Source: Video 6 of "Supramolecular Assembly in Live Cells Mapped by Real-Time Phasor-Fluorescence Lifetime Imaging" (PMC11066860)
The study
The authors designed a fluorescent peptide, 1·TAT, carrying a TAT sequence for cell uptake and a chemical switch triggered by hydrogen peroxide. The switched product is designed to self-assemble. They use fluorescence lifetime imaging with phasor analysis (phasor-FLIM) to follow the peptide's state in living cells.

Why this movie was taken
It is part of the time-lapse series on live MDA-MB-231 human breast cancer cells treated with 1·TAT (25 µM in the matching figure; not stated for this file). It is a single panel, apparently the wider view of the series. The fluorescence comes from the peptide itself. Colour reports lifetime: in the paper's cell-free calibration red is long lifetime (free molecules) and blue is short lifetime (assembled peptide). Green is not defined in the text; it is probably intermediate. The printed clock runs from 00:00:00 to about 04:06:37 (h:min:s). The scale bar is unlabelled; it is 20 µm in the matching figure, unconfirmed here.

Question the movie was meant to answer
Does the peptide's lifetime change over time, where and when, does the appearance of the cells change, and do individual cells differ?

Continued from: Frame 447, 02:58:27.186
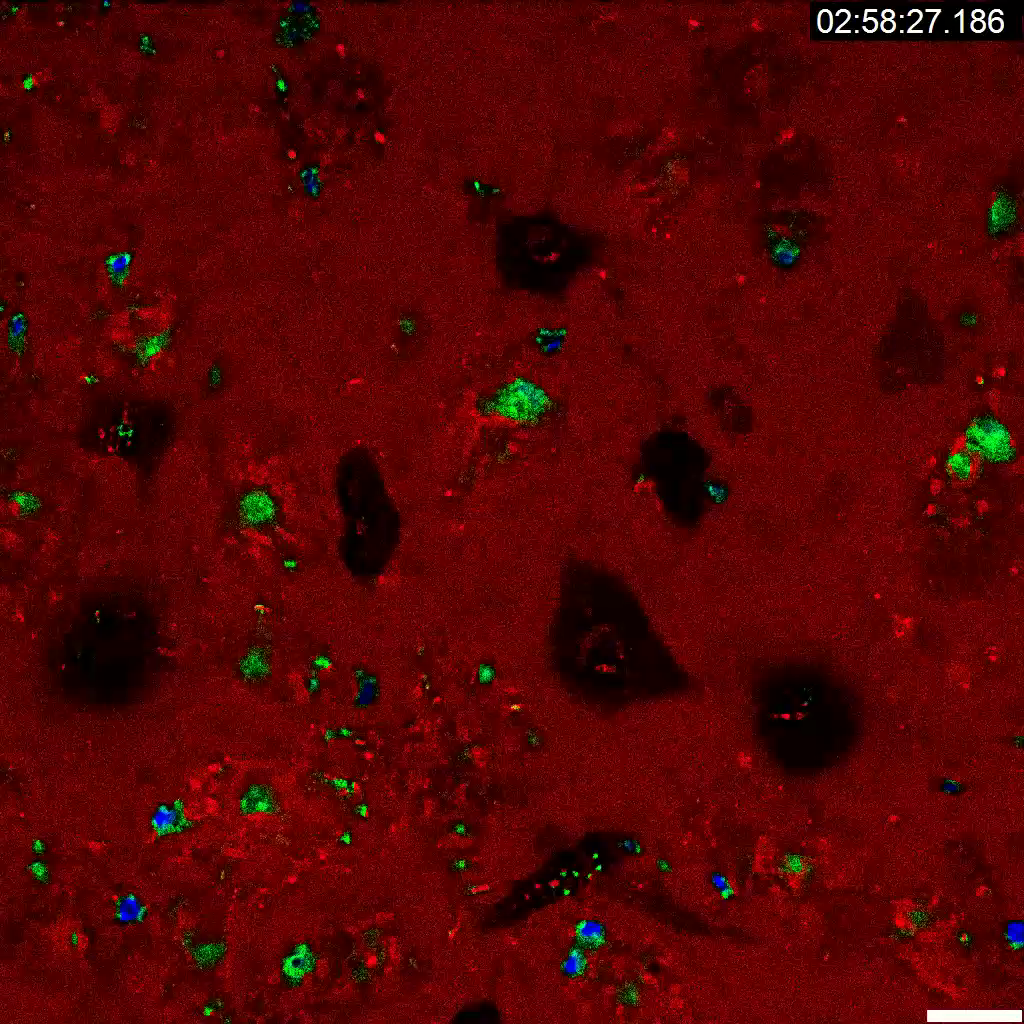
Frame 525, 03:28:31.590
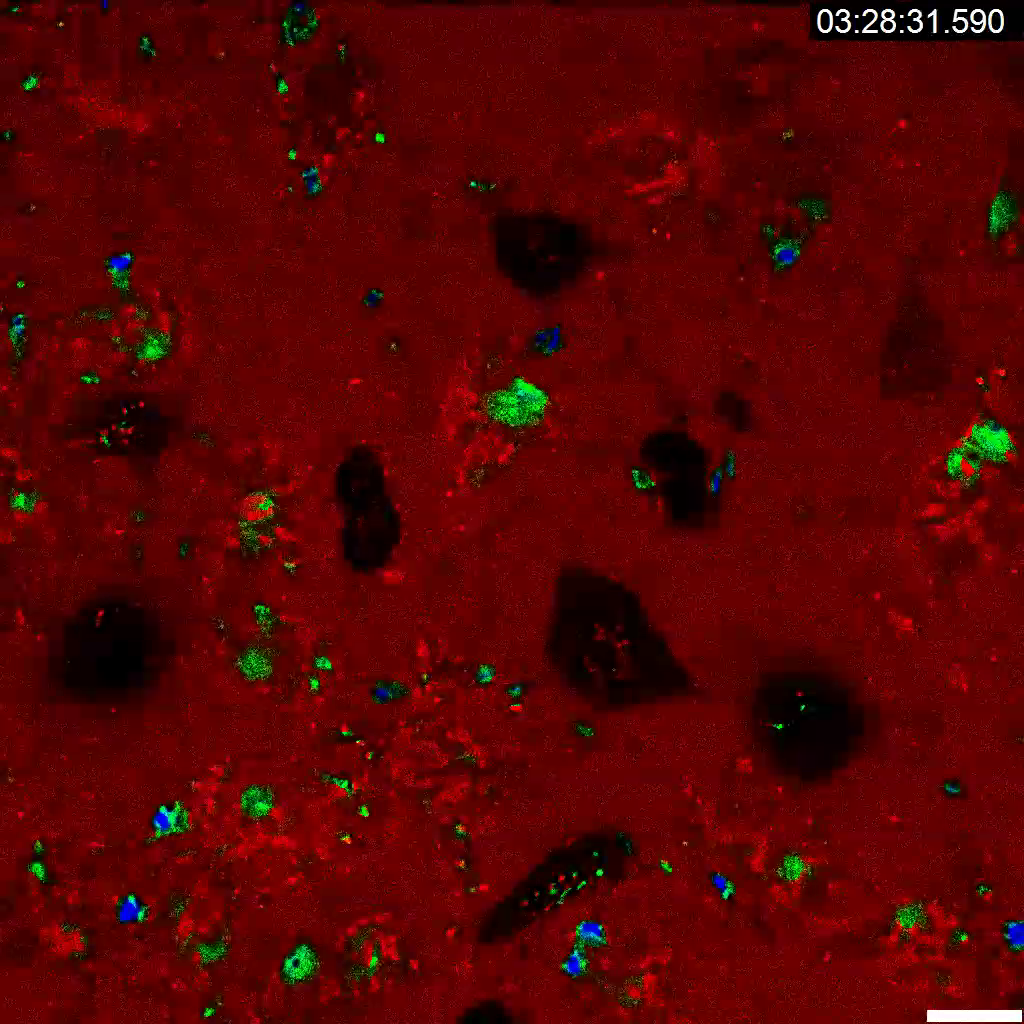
The surviving cells still exclude free peptide, while the large central cell keeps its vesicles gathered. Its long-lifetime puncta form a loose rosette from 3:04 onward, consistent with endosomes held near the nucleus, and they show no lasting conversion. The lower-right oval cell alternates between long and intermediate lifetime, and the contracted bottom cell stays mixed. A thin dark profile beside that cell disappears between 3:08 and 3:12 and does not return; retraction, detachment or peptide entry could explain this.

Peptide at some borders probably continues to mature. A small mixed deposit at lower left turns intermediate by 3:04 and stays so, and a long-lifetime spot beside the lobed cell becomes intermediate by about 3:18. The patch left of the narrow dark cell goes back and forth, supporting depth or patchy composition over a one-way switch. Pale lower cells show more bright long-lifetime patches, perhaps from continued uptake or surface binding, although focus may contribute. The compact short-lifetime cores persist.

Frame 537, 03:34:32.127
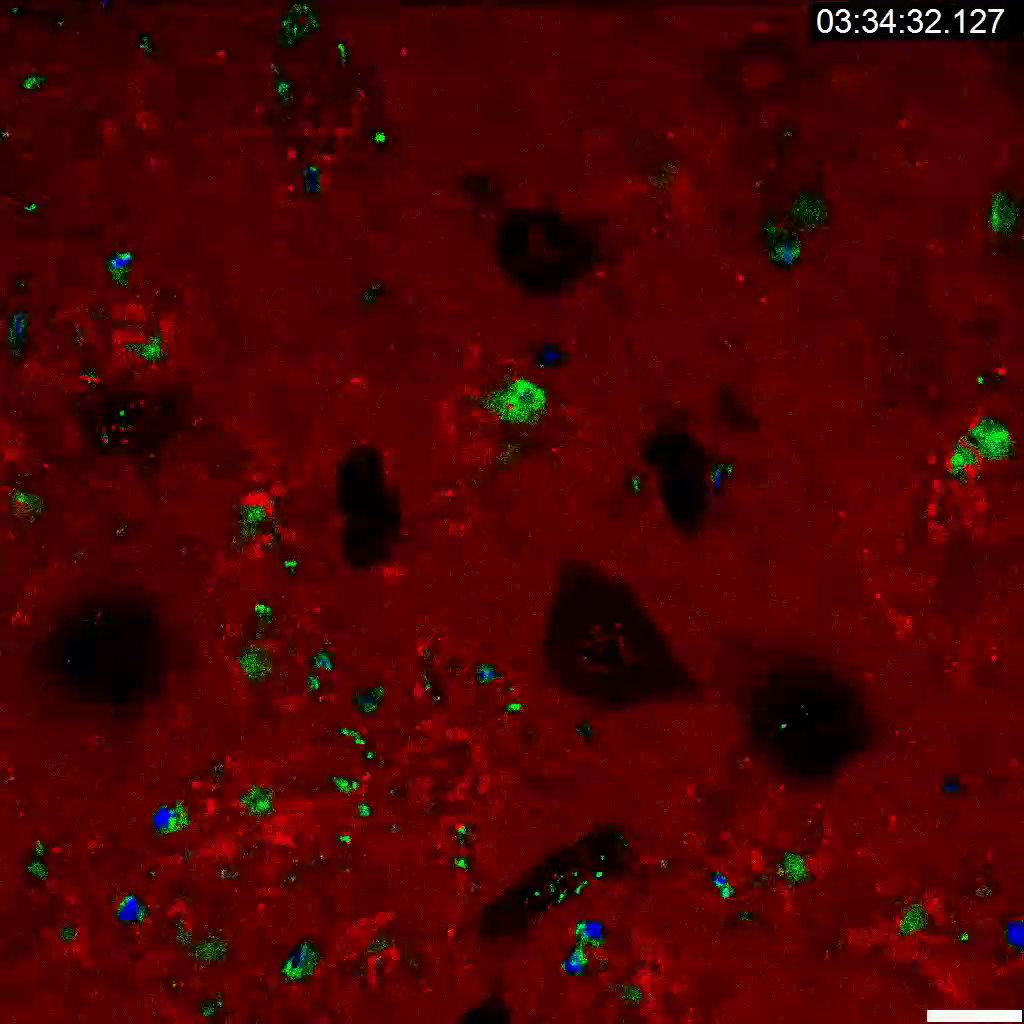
The surviving dark cells still exclude free peptide, but a pale, flat cell in the lower-left group now shows a more uniform change of state. A curved row of puncta along it, partly long-lifetime at 3:28, reads mostly intermediate from about 3:30 and stays so through 3:34. The curve suggests peptide held along a cell edge or around a nucleus, where crowding, acidity or partial assembly could shorten its lifetime.

The contracted bottom cell's puncta become mostly intermediate again by 3:32. The lower-right oval cell switches from intermediate to long and back within minutes, so vesicles crossing the focal plane remain likely; the central cell keeps its largely long-lifetime rosette.

A pale triangular cell at the right begins to approach the medium. It rises from about 60% of the medium's brightness at 3:28 to nearly 80% at 3:34, starting by 3:30, before the bath dims. Its outline stays in place as it fades, so late peptide entry is plausible, though lifting out of focus is possible.

Compact short-lifetime cores persist, while a ring-shaped bottom deposit gains a short-lifetime part too recently to judge.

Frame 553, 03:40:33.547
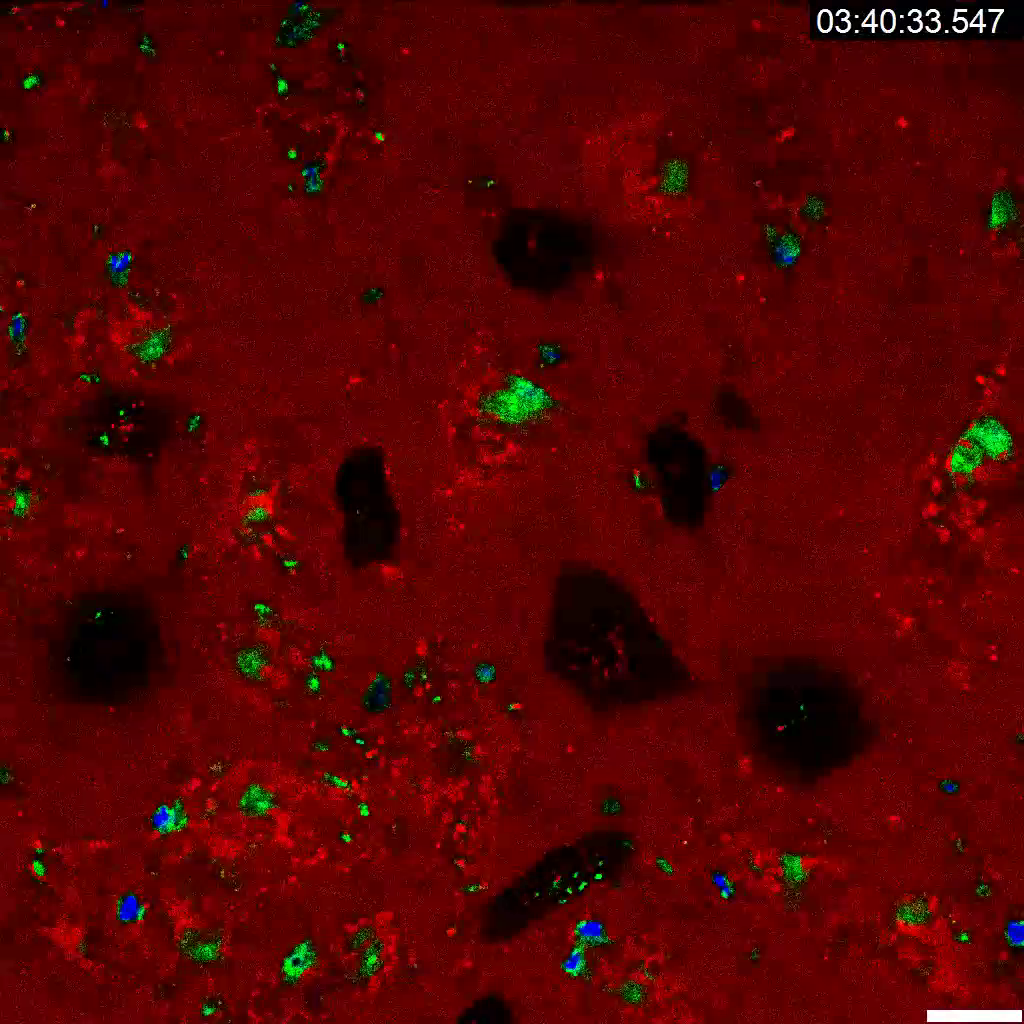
The pale triangular cell at the right has now filled: it rises to the medium's level by 3:38 and stays near it through 3:40, while the bath recovers its brightness. Persistence across the focus change favours peptide entry, although lifting away would also hide it.

Other pale, flat cells probably hold free peptide in many vesicles, while peptide in the patches beside or on them stays in a shorter-lifetime state. Long-lifetime granules surround intermediate-lifetime patches in the lower-left group, below the patch above the central cell and at the right edge. A pale upper-right cell brightens around its patch by 3:38. Uptake could add to this signal, but the cells sharpen nearly together, so focus may only be revealing vesicles already loaded.

The curved row stays mostly intermediate through 3:40. In the round dark cell at left, a long-lifetime punctum reads intermediate from 3:36, possibly through crowding, acidity or partial assembly. The contracted bottom cell also remains mostly intermediate, while the central rosette stays long and the lower-right oval cell becomes mixed again.

The ring-shaped deposit's short-lifetime part is gone by 3:36, so it was not stable maturation. Compact short-lifetime cores persist, and the dark cells still exclude free peptide.

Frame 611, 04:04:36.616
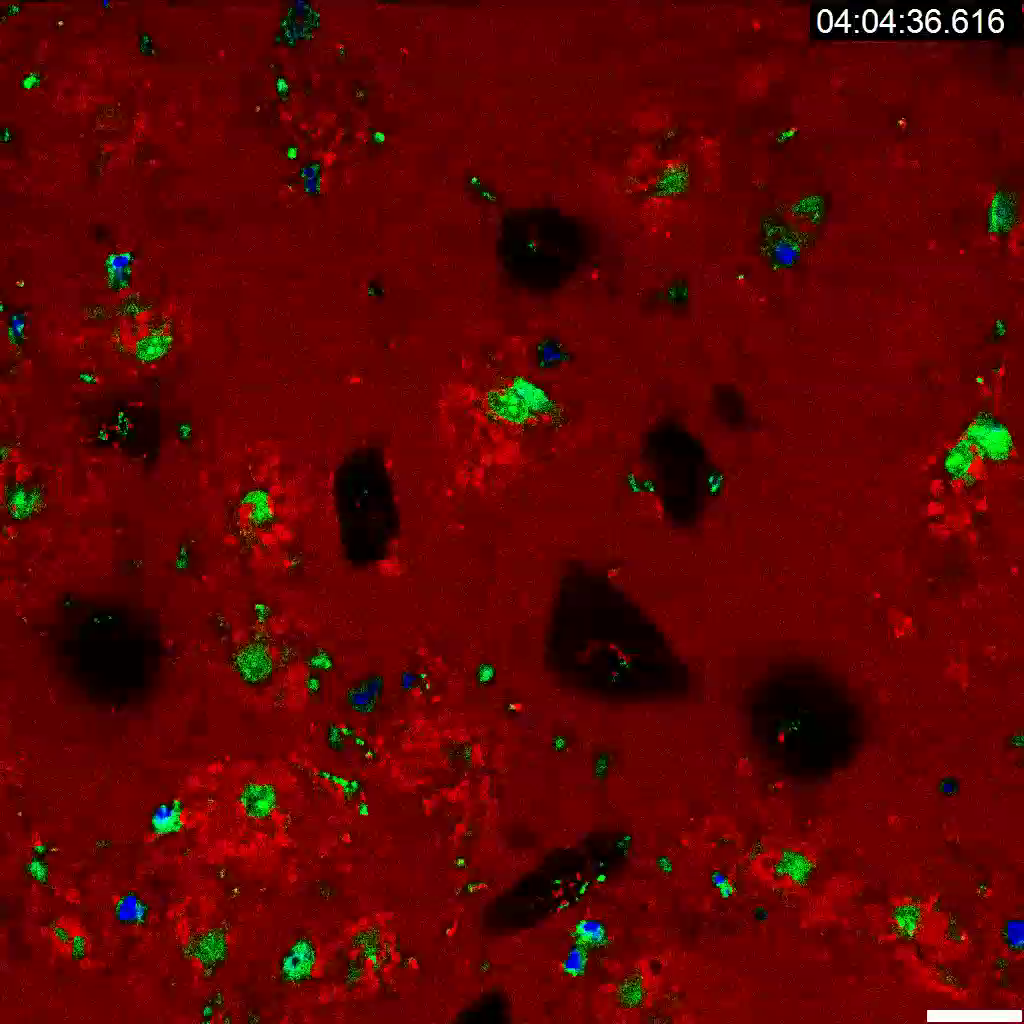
Peptide-loaded vesicles are still held around the nucleus without a lasting change of state, and the main dark cells keep free peptide out. The large central cell's long-lifetime rosette persists, with intermediate-lifetime puncta joining it only around 4:00 to 4:04. A pale lower-left cell briefly shows a similar ring of long-lifetime granules at 3:44 to 3:48, probably endosomes around its nucleus. The contracted bottom cell remains mostly intermediate with some long-lifetime puncta. The round left cell's puncta return to long lifetime by 3:52, so its shift was not a stable conversion.

The former triangular cell at the right becomes about 20% brighter than the medium between about 3:54 and 4:02, then returns to its level. This modest overshoot supports entry rather than lifting away.

Held peptide elsewhere is more settled. The curved row stays mostly intermediate for over half an hour, and a small spot near it turns short by 3:44 and remains so, consistent with assembly. But the larger patch beside that spot and the one left of the narrow dark cell keep switching, so depth or uneven packing still matters. The mixed left-hand cell looks smaller and paler by 4:04, but its core stays as dark as before, so barrier loss is unproven. Compact short-lifetime cores persist.

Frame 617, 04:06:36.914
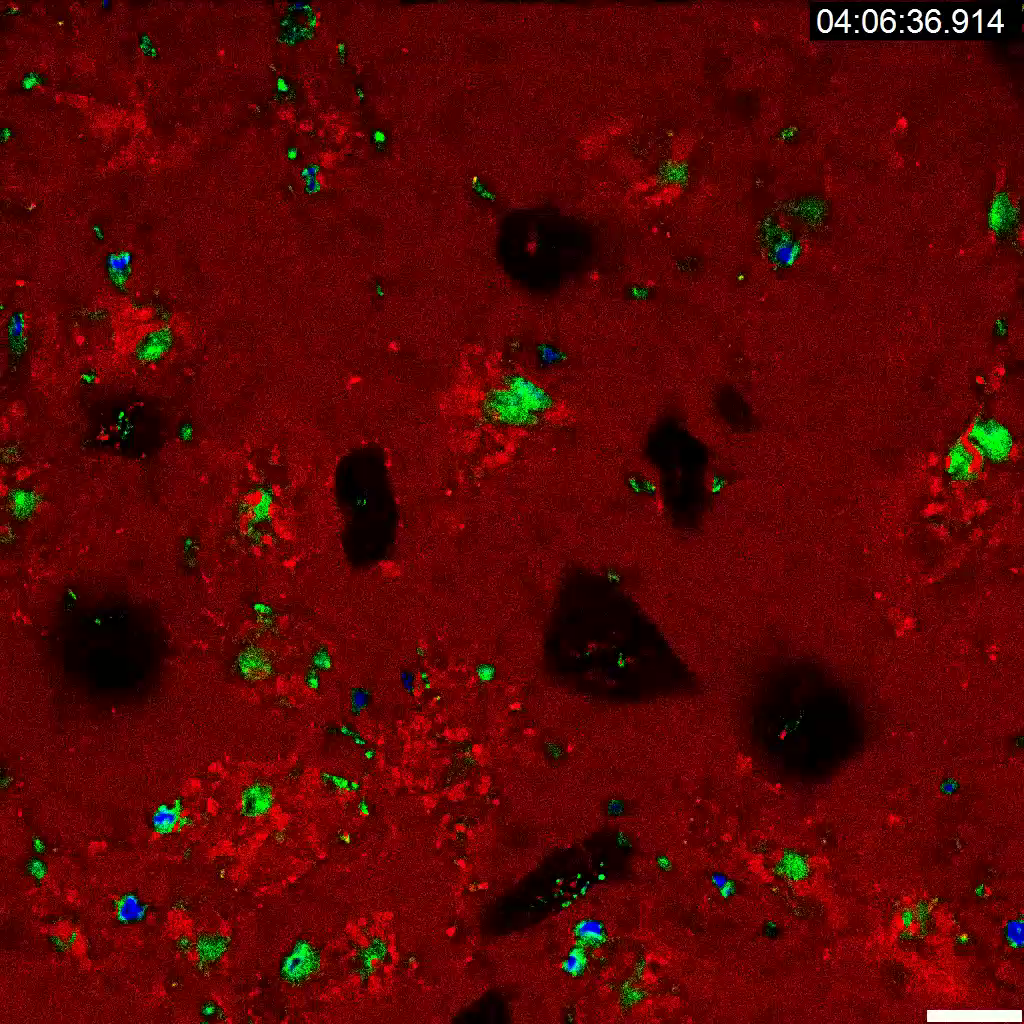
The surviving cells end the movie with their barrier to free peptide intact and without broad conversion inside. The mixed left-hand cell regains part of its dark outline after looking paler at 4:04, so my hint of barrier loss is weaker. The contracted bottom cell's puncta remain mostly intermediate, and the large central cell keeps mixed puncta near its presumed nucleus. The upper central cell instead shows a long-lifetime spot. Shifts in both directions fit vesicles crossing the focal plane better than a one-way peroxide switch.

The larger intermediate- and short-lifetime patches all lie on pale cells or at cell borders; the dark cells hold only small puncta. Held peptide therefore reaches this size only where cells have become pale or outside the intact ones, although the movie cannot say whether the damage allows the conversion or follows from earlier peptide.

A long-lifetime strand again runs between the two lobes of the right-edge deposit, as it has on and off, suggesting free peptide between blocks of crowded or partly assembled material. Compact short-lifetime cores persist, consistent with stable assembly in scattered deposits. After four hours, conversion remains local and cells still differ, but the trigger is unproven.

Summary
MDA-MB-231 cells meet 1·TAT as free, long-lifetime peptide in the medium, and an intact plasma membrane keeps them dark. About 30 cells exclude it at the start and about ten at the end. Cells fail one at a time. The clearest go from dark to brighter than the bath, then fall back to a pale level of roughly 70 to 90%: three at about 14 to 18 minutes, then single cells at 30 to 32, 50 to 56, 60 to 64 and 130 minutes. Entry with brief binding, then leakage, would explain this. In the oval cell that peaked at 2:10, the puncta vanished as the interior filled. Cells still dark collect peptide only in small puncta, probably endosomes, which shift between long and intermediate lifetime without settling. Lasting change sits in deposits at cell borders and in compact patches in pale cells. Border deposits had short-lifetime cores by 34 minutes that persisted. Patches in pale cells began long, then turned intermediate, some partly short. Intermediate-lifetime area kept growing, more than doubling after about 1:45, whereas short-lifetime area changed little after about 1:35.

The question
Partly. Lifetime does shorten: little but free peptide is evident at 0:00, layered border deposits appear at 0:16, and compact short-lifetime cores are present at 1:44, 2:58 and 4:06. At 4:06 none of the larger intermediate- or short-lifetime patches lies in a dark cell; they sit on pale cells or at borders, and no cell fills broadly with short-lifetime peptide. Cells differ strongly: some fail within 20 minutes, others survive four hours, and at 1:44 the contracted bottom cell holds intermediate-lifetime puncta while the large central cell's are long. Cells also contract, re-extend or become pale, though focus contributes. In the cells that could be followed, filling with long-lifetime peptide came before their own deposit. The movie cannot show that hydrogen peroxide is the trigger, that short lifetime here means assembly, or that assembly harms cells.

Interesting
1. Failed cells later gain one compact deposit: the lower-right corner cell about 4 minutes after its peak, the oval cell 14 minutes after. Each starts long or intermediate and then shortens. Peptide may bind exposed nuclear or other material and crowd or assemble there. Order fairly sure, cause unsure. Test with z-stacks, a nuclear stain, propidium iodide and a non-switchable peptide.

2. Cells briefly exceed the bath's brightness, then fall below it in minutes. Peptide may bind inside after membrane failure, then leave with its binding partners; emptying vesicles may add to the peak. Brightening sure, mechanism unsure. Test with a membrane-impermeant dye, a cytosolic protein marker and z-stacks.

3. Many deposits have a short-lifetime core and an intermediate rim, although earlier ones were layered side by side. Assembly may start at one site and recruit peptide at its surface, but photon pile-up or optical mixing with the free peptide around it could imitate this. Pattern sure, cause unsure. Test with lower laser power, catalase, cell-free medium and correlative electron microscopy.

